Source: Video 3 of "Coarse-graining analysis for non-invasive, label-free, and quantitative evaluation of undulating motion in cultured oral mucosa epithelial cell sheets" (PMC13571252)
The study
The authors grow confluent sheets from human oral mucosa keratinocytes, film them without labels, compute the velocity at every pixel by optical flow, and average it over larger and larger squares (coarse-graining) to measure how far neighbouring cells move in the same direction.

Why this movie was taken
It illustrates an image-processing step. The authors report micro-vibrations from the time-lapse microscope, and estimate them as the average velocity over the whole field, which is subtracted from each local velocity (baseline correction). The same field of a "standard" sheet (medium with 10% fetal bovine serum) is shown twice: left, labelled "Without baseline correction"; right, labelled "With baseline correction". Greyscale, label-free microscopy, 4× objective; there is no fluorescent marker. Imaging in the study was every 8 min for 4 h (31 images); no clock is printed, and how the movie's frames map to these images is not stated. Passage and age of this sheet are not stated. Scale bar 40 µm.

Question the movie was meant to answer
How does the recorded motion of the same sheet compare with and without the baseline correction?

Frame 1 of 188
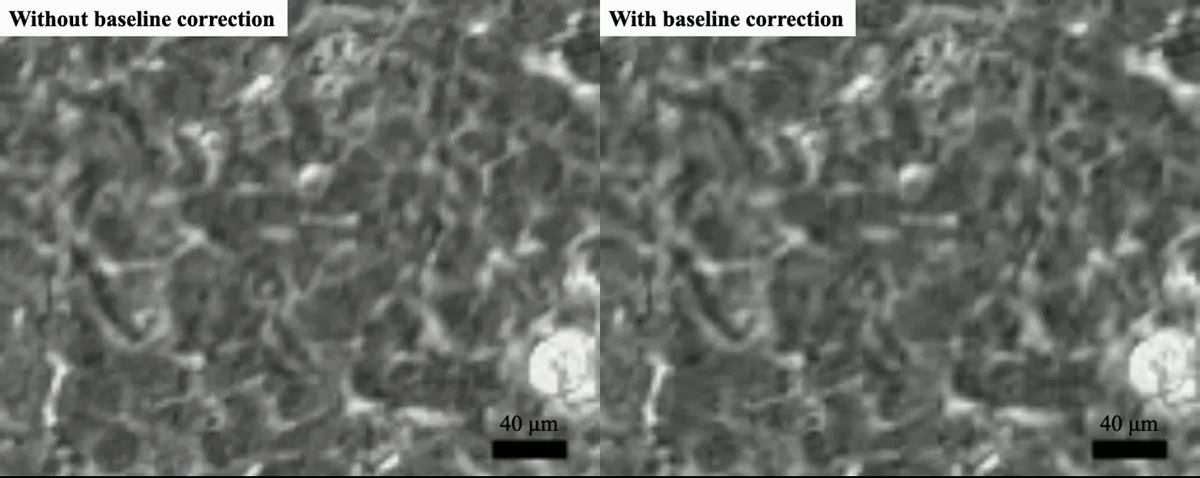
Human oral keratinocytes form a confluent sheet here, with dark, closely packed, roughly polygonal bodies, many about 25-40 µm across, meeting along brighter borders with no obvious cell-free gap. The contrast is optical, from cell thickness and edges, so it identifies no particular junction or protein.

In keratinocyte sheets generally, integrins grip the substrate and actomyosin generates traction, while E-cadherin junctions and keratin-anchored desmosomes pass force between neighbours. A cell in such a crowd can move only as its neighbours yield, so motion tends to be slow and shared over some distance, and proliferating basal cells may lie beneath differentiating ones. How far that shared direction extends is what the study measures. Whole-field shaking can mimic it, because it displaces every cell equally; subtracting the field average should leave cells moving relative to one another, but would also remove any genuine drift of the whole sheet.

The sheet is crowded and uneven: some borders are sharp, others blurred, perhaps where cells overlap or stratify. One very bright, rounded, granular body nearly 40 µm across probably represents a detached or dying cell, or a small clump, on the sheet. Both panels show the same cells in matching arrangement; one frame cannot reveal their motion.

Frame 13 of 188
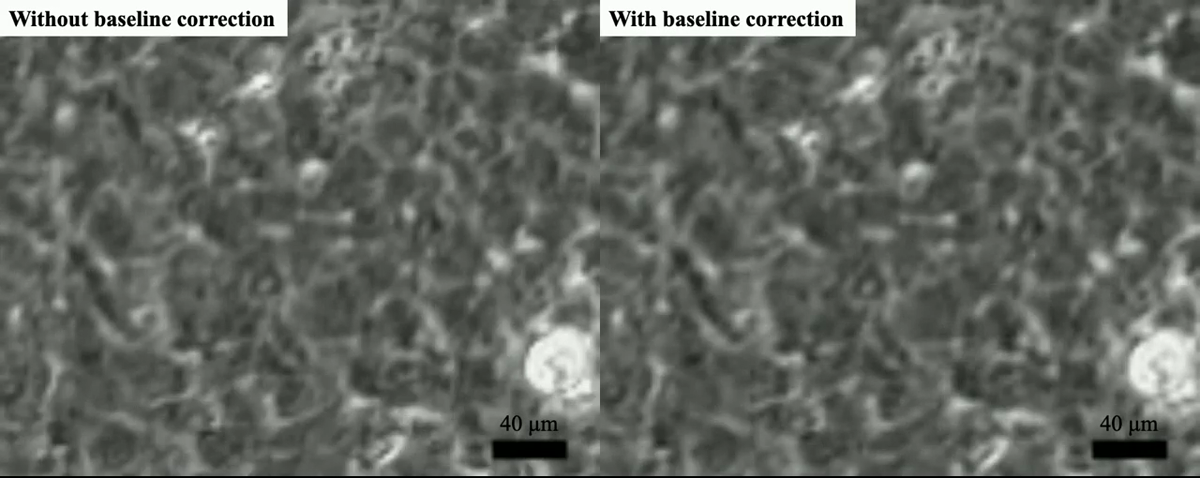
The keratinocytes stay packed and keep their neighbours while their edges change shape. All the change comes in a single step between frames 7 and 9, with the sheet static on either side. Since 188 frames for 31 images is about six each, this is probably one 8-minute interval.

Several bright borders fade or thin, notably the upright one at lower left and a short seam above it, while small bright points appear elsewhere. Cells may be flattening or sliding their margins over one another as actomyosin tension and adhesion shift. Contrast also falls by about 15% across the whole field, so a settling focus explains part of the fading at least as well. The fading occurs in both panels, so the correction did not create it.

The rounded body changes its granular interior slightly. Uncorrected, it shifts about 2 µm, and the rest of the sheet shifts by the same amount in the same direction; corrected, it shifts only about 0.3 µm. Nearly all of its displacement was therefore shared across the field, which could be stage vibration or true sheet drift. One step cannot show whether neighbouring cells keep moving together.

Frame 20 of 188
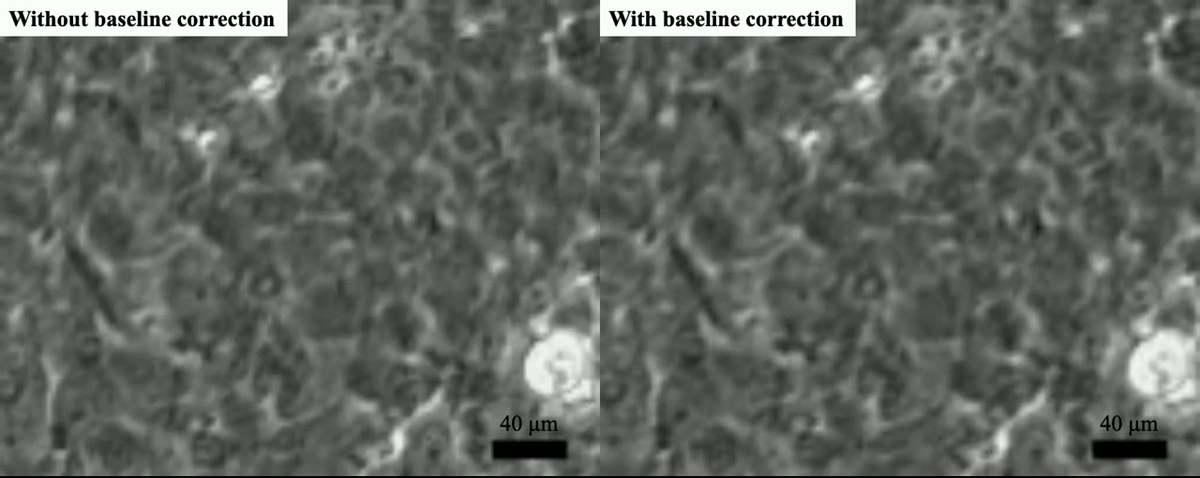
Individual keratinocytes remodel their margins much faster than the sheet changes its layout. The change comes in two steps, just after frame 13 and again between frames 18 and 20, which fits the estimate of about six frames per image, so this is probably 16 minutes.

Near the lower edge, left of the scale bar, short bright segments give way to a curved rim, which then straightens into an oblique seam about 60 µm long. That is longer than most single cells here, so it may be the raised edge or ruffle of a large superficial cell sliding over its neighbours, or a border pulled taut by actomyosin. At upper right, bright patches likewise give way to a thinner rim around a dark cell. A small bright body near the upper centre vanishes in the first step, perhaps by detaching or flattening.

The large rounded body and the long dark cleft at left keep their places in the sheet. Both panels show the same remodelling, so these local changes survive the correction. Uncorrected, the whole field shifts back by roughly half a micrometre in the first step and by less in the second, partly undoing the previous shift as vibration would.

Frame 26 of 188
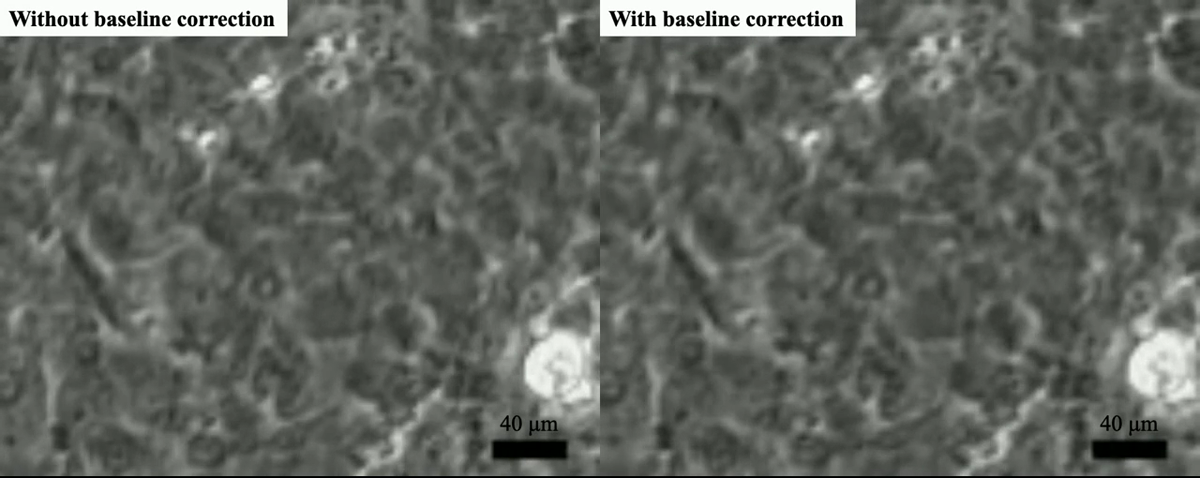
The keratinocytes hold their positions while reworking their thin margins, again in one step, between frames 25 and 26, so this is probably one 8-minute interval. The oblique seam left of the scale bar keeps its place and most of its length, but its smooth, bright edge breaks into a fainter, scalloped line. A border held taut by actomyosin should stay straight, so this weakens that reading. It better fits a thin, ruffling edge, where local actin assembly and retraction change the height of the margin, or a border whose tension has slackened.

Elsewhere, the rim beside the dark cell at upper right dims, while the granular cluster near the top centre brightens. With changes in both directions, a uniform loss of focus is unlikely to explain everything, though cells at different heights could respond differently.

The rounded body and the long cleft stay nearly fixed in both panels. The shared displacement is only about half a micrometre, but that is as large as the typical movement of one cell border relative to another here, so removing it still matters for measured velocity.

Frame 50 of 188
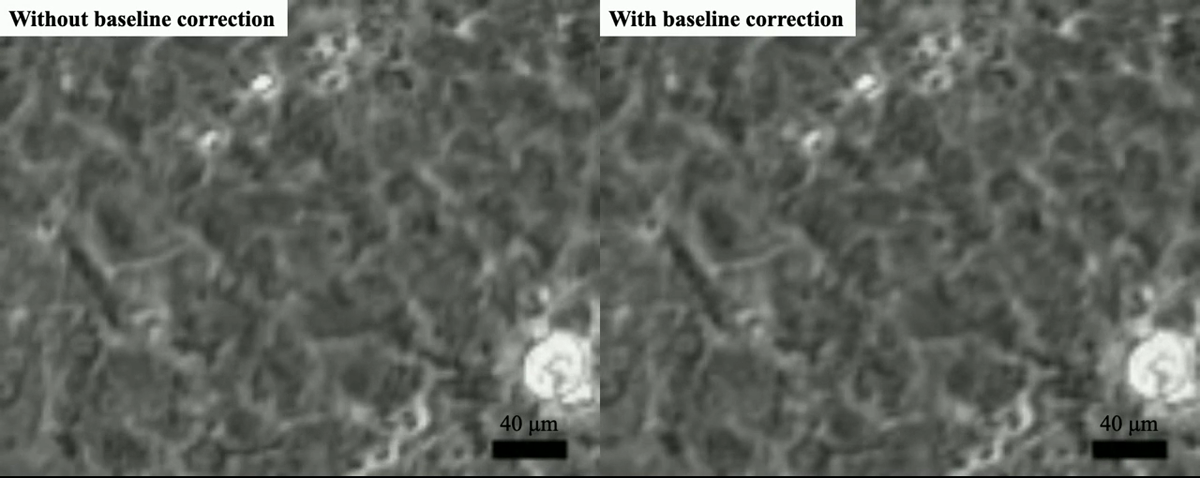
The keratinocytes keep reworking their margins while the sheet stays in place, over about four image intervals, probably 32 minutes. The seam left of the scale bar changes repeatedly without travelling far. Its broken edge smooths, then bends into a hooked rim meeting the border of a dark cell. This continued reshaping supports a mobile, ruffling margin over a fixed, taut border.

Beside the long cleft, a sagging thin border becomes straighter and sharper, probably because actomyosin tension rises along it or the neighbouring cells pull on its ends. The bright strand above the rounded body instead thins and fades by stages, as a raised margin would if it flattened or retracted. The upright border at lower left also fades, and the dark cell at upper right loses its contrast; changes in height or focus could contribute to both.

The cleft and the rounded body stay nearly fixed, and both panels show the same remodelling. Much of the visible change is therefore local and tells us little about shared migration.

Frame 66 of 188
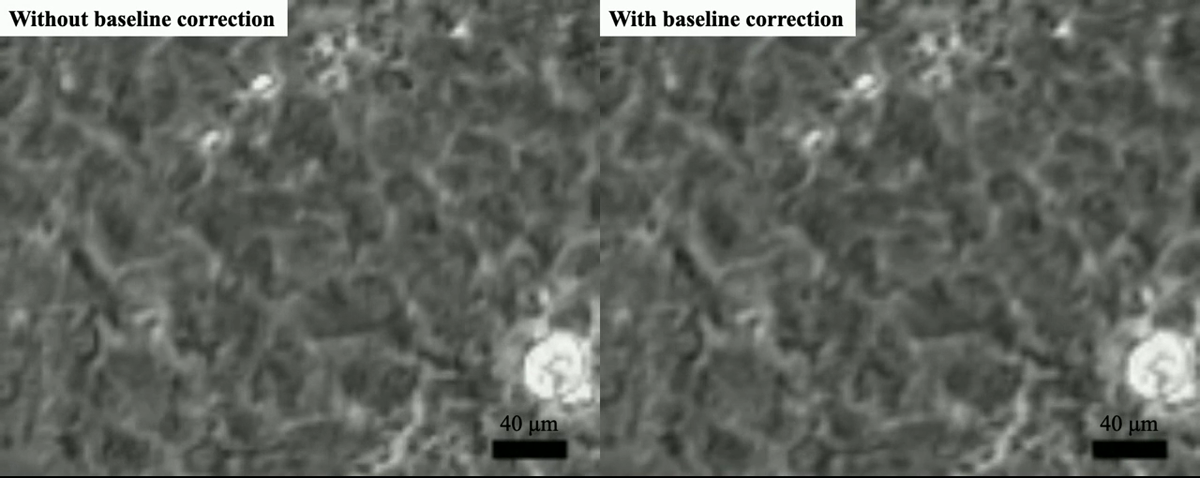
The keratinocytes keep remodelling their margins without exchanging places, in two steps, probably 16 minutes. Left of the scale bar, the hooked rim first dims and breaks up, then re-forms as a straighter, upright ridge at nearly the same site. A ruffle can collapse and rebuild this way as actin assembly and retraction alternate, so the earlier reading still fits.

The thin border beside the long cleft loses its sharpness and bends again. Its straightening was therefore temporary: any rise in actomyosin tension has probably relaxed, or the margin has changed height. The cleft itself becomes shorter and fainter, perhaps as adjoining cells spread into it or lift across it, so it is less fixed than it seemed.

The dark cell near the centre gains an arched upper edge, and polygonal outlines sharpen at upper right, where an oblique bright border fades. Slight refocusing could contribute. The rounded body stays nearly fixed and both panels show the same reshaping, with little shared drift.

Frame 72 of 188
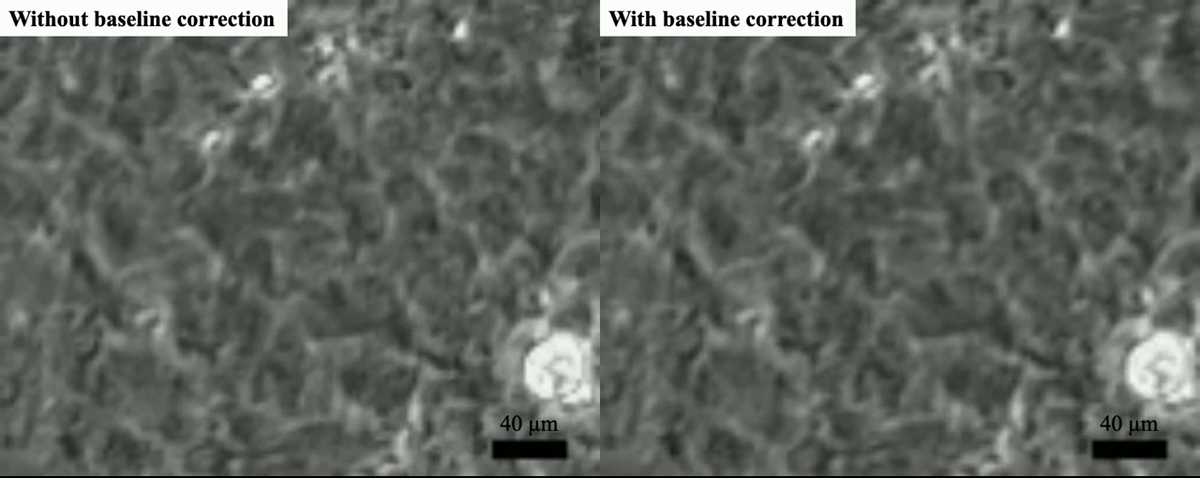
The keratinocytes make one more step of local margin remodelling and then hold still, probably a single 8-minute interval. Left of the scale bar, the ridge loses most of its slanting lower foot and the short side branch near its top, leaving a shorter, more upright crest. A ruffling margin could do this by retracting or flattening along part of its length while the rest stays raised, which adds to the case against one continuous taut border.

The dark cell near the centre also loses the crisp lower edge it shared with its neighbour, perhaps as the two margins change overlap or height; a slight focus change could do the same. Near the top centre, the granular cluster rearranges its bright parts without leaving its site, so it may be a blebbing cell or loosely held debris.

The rounded body and the long cleft hold position in both panels. The shared displacement is only about 0.4 µm uncorrected and is nearly absent after correction.

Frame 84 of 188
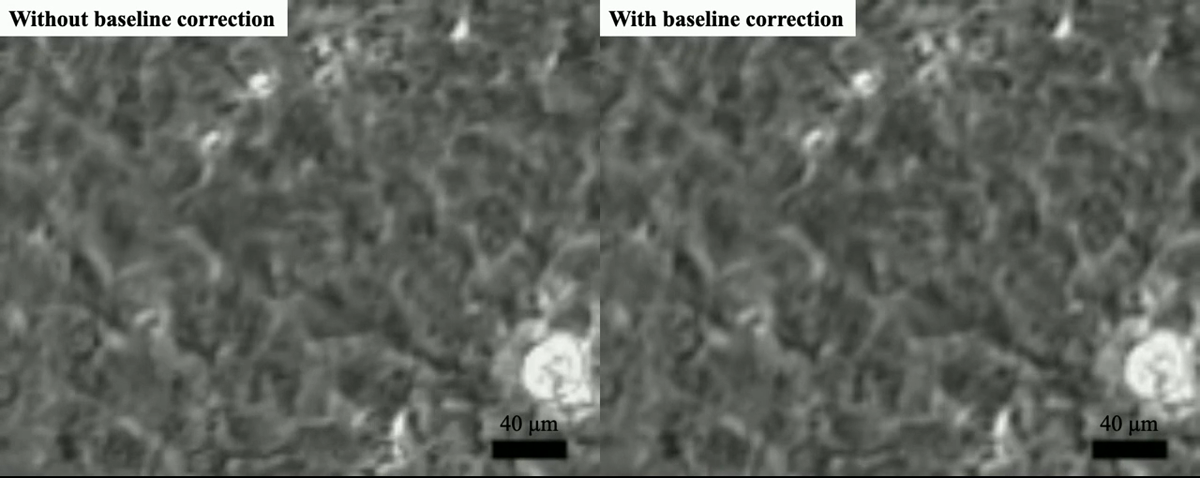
The keratinocytes continue to reshape their margins without changing neighbours, in two steps, probably 16 minutes. Left of the scale bar, the ridge contracts in stages: its upper part fades while its lower part brightens into a slanting wedge, which then shortens again, leaving a compact spike roughly 20-25 µm long, about half the earlier length. A ruffle folding back and thickening as its actin network retracts would do this, although a cell edge tilting upward could look similar.

Between the dark cell near the centre and the rounded body, a dark seam becomes longer and more continuous in the second step. The adjoining margins may be pulling apart slightly or losing overlap, but no cell-free gap is clear. Beside the long cleft at left, the sagging thin border nearly disappears while the curved rim next to it persists, so the loss is local.

In the second step the whole uncorrected sheet, the rounded body included, shifts about 1 µm; corrected, the shift falls to about 0.1 µm. The reshaping of the ridge and seam remains after that subtraction, so it is not a product of the shared movement.

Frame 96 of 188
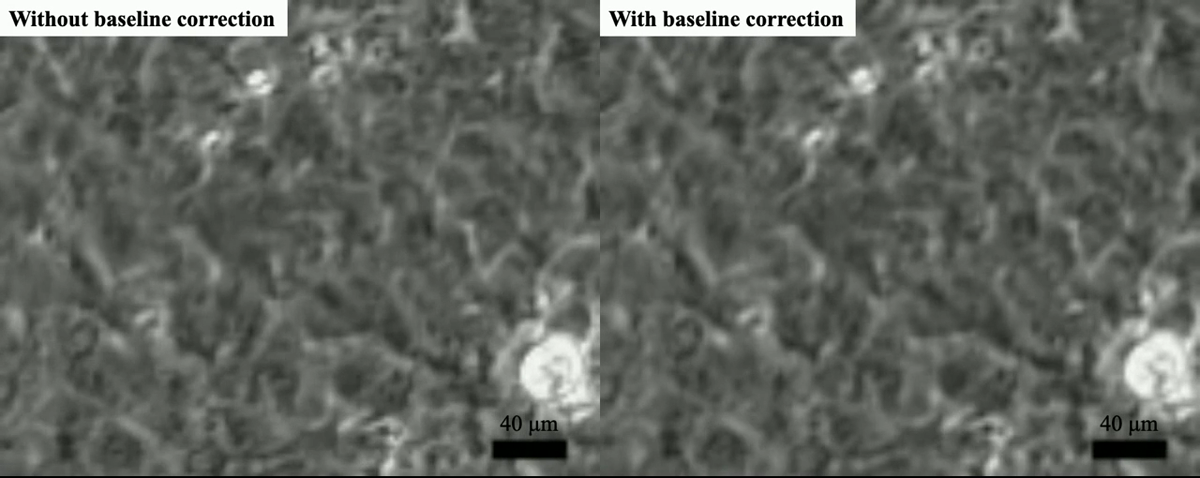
The keratinocytes keep rebuilding their margins in place, in two steps with stillness between them, probably 16 minutes. Left of the scale bar, the compact spike breaks into a dimmer, wavy band in the first step, then spreads in the second into a nearly horizontal crest above a short stem. The earlier contraction was therefore not a final retraction. A ruffle that folds back and reopens as actin assembly and contraction alternate would do this, although a tilting superficial cell edge remains possible.

Above and left of the rounded body, the left arm of a V-shaped border brightens and sharpens only in the second step. Those neighbouring cells may be raising or overlapping their margins there, or tightening the border; brightness alone cannot separate these. The pale fringe beside the rounded body also becomes a clearer curved rim.

The rounded body and the dark seam beside it stay nearly fixed, and both panels show the same remodelling, so shared drift remains small.

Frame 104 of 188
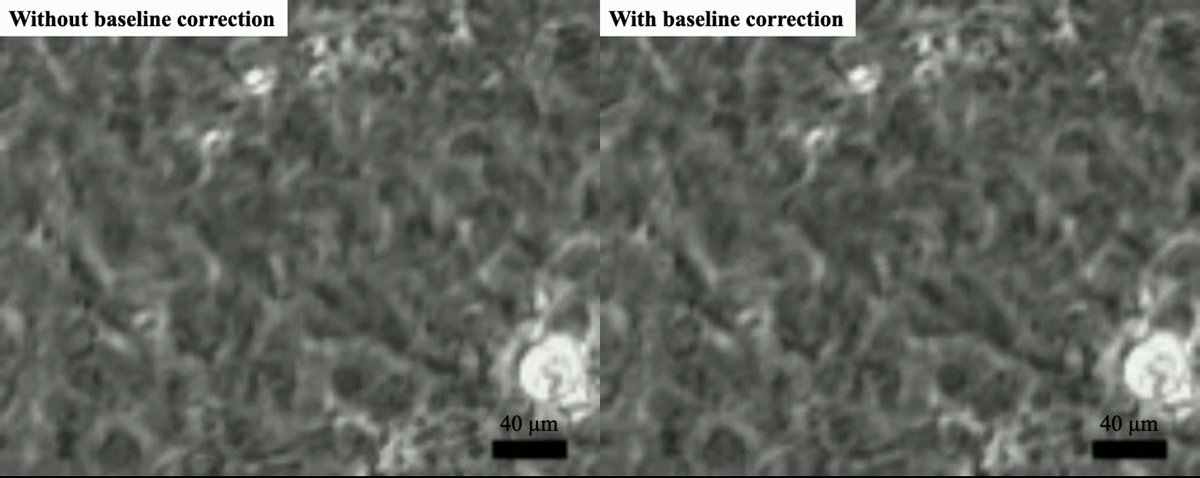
The keratinocytes again rework their margins while keeping their neighbours, in two steps separated by stillness, probably 16 minutes. Left of the scale bar, the crest first loses its clean outline, then breaks into a lacy patch of short branches reaching toward the bar, with a separate slanting edge on its other side. A ruffle that collapses into several small folds would look like this, although a fragmenting superficial cell is also possible.

Above the rounded body, the left arm of the V-shaped border fades only in the second step, leaving a bright knob at its upper end while the right arm persists. Its earlier brightening was therefore brief, which fits a change in margin height or overlap better than a lasting tightened junction. Near the lower left, a cell that already had a dark centre gains a more complete pale arch around it, perhaps by changing thickness, though focus could contribute.

Uncorrected, the whole sheet shifts about 1 µm in the first step and about 1 µm back in the second; corrected, both shifts nearly vanish. Crawling cells rarely reverse together so exactly, so this back-and-forth is good evidence for stage vibration.

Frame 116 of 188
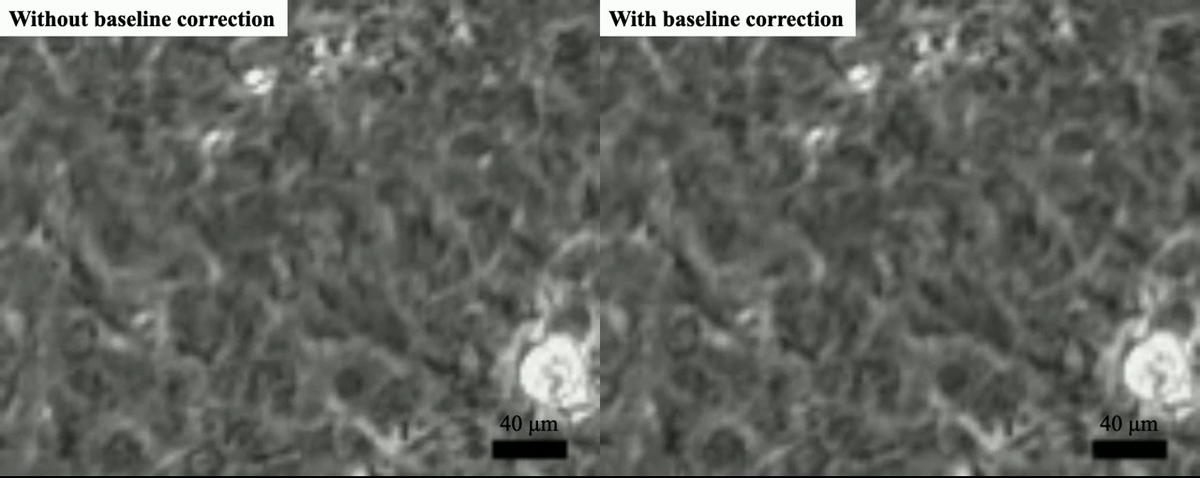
The keratinocytes redraw several borders while the sheet stays in place, in two steps with stillness between them, probably 16 minutes. Above and left of the rounded body, a faint short line that already lay beside the tip of the V lengthens and sharpens in the first step. In the second, it joins the V's right arm in a nearly straight line about 50 µm long, making a branched junction. Neighbouring cells may be pulling this border taut through actomyosin, or one may be sliding a thin margin over another; its stepwise appearance does not show that a new junction formed.

Left of the scale bar, the lacy patch consolidates into a smoother oblique band, then a forked crest. Small folds merging back into one ruffle would do this, so the site is still active and outright fragmentation of a superficial cell looks less likely.

The long cleft at left does not recover: corrected, its longest dark stretch shortens from about 30 to 20 µm, so neighbouring margins are probably still spreading or changing height across it. Shared drift stays small, about 0.3 µm in each step.

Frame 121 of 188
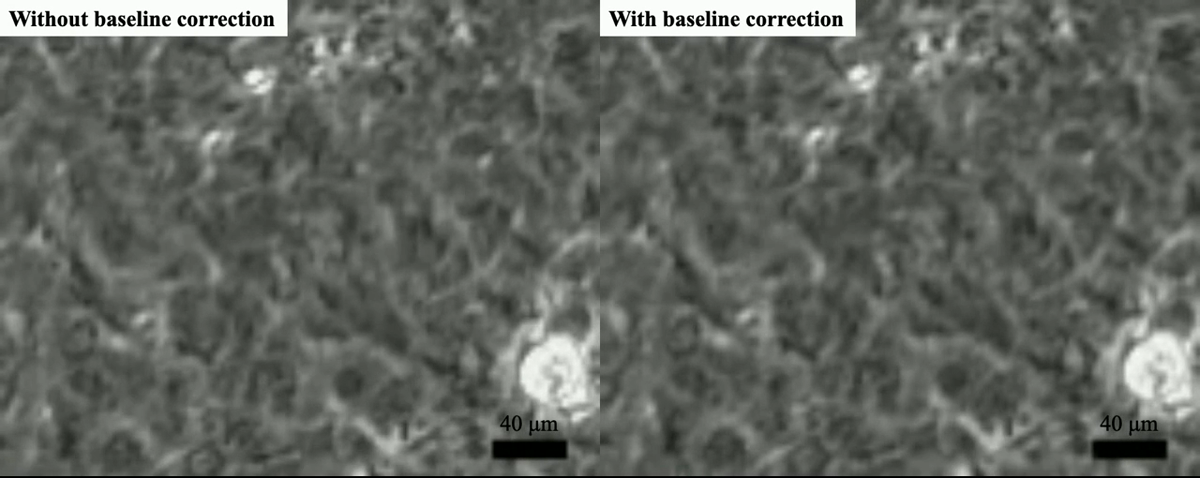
The keratinocytes show no visible change here: the forked crest left of the scale bar, the straight border above the rounded body, the long cleft and the rounded body all keep their shape and place in both panels. At about six frames per image, these six frames are probably one recorded image held on screen, so the stillness says nothing about whether the cells paused. Their actin and junctions probably kept turning over, as in other living epithelia, but this stretch cannot show it.

The hold does help in judging the earlier steps. With no new image, borders do not flicker or fade, so the remodelling in those steps reflects real differences between recorded images, whether from the cells or from focus. It also means that the apparent stop-and-go rhythm probably comes from sampling every 8 minutes, and a ruffle could rise and collapse unseen between two images.

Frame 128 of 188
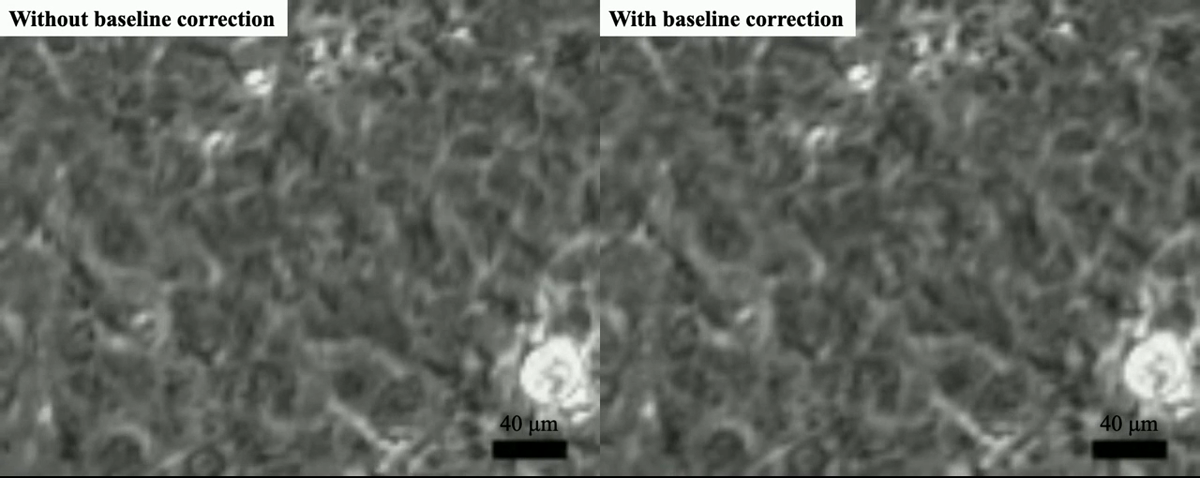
The keratinocytes take down a border they had only just displayed, in two steps with stillness between, probably 16 minutes. Above and left of the rounded body, the free end of the straight thin border first bends into a shallow hook, then most of it fades, while the V beside it persists and its left arm shows more clearly again. A border held taut by actomyosin should not sag and vanish so soon, so this one was more likely a thin margin that slid over a neighbour and then retracted or flattened, although lost tension or a small focus change could also contribute. The cells around it keep their places, so there is no sign of neighbour exchange.

Left of the scale bar, the forked crest loses its upright prongs, passes through a lacy stage and becomes a straighter oblique ridge, as a ruffle merging its folds would.

Uncorrected, the whole field shifts about 0.9 µm in the second step; corrected, it shifts about 0.1 µm. The border loss appears in both panels, so it is local and separate from that shared movement.

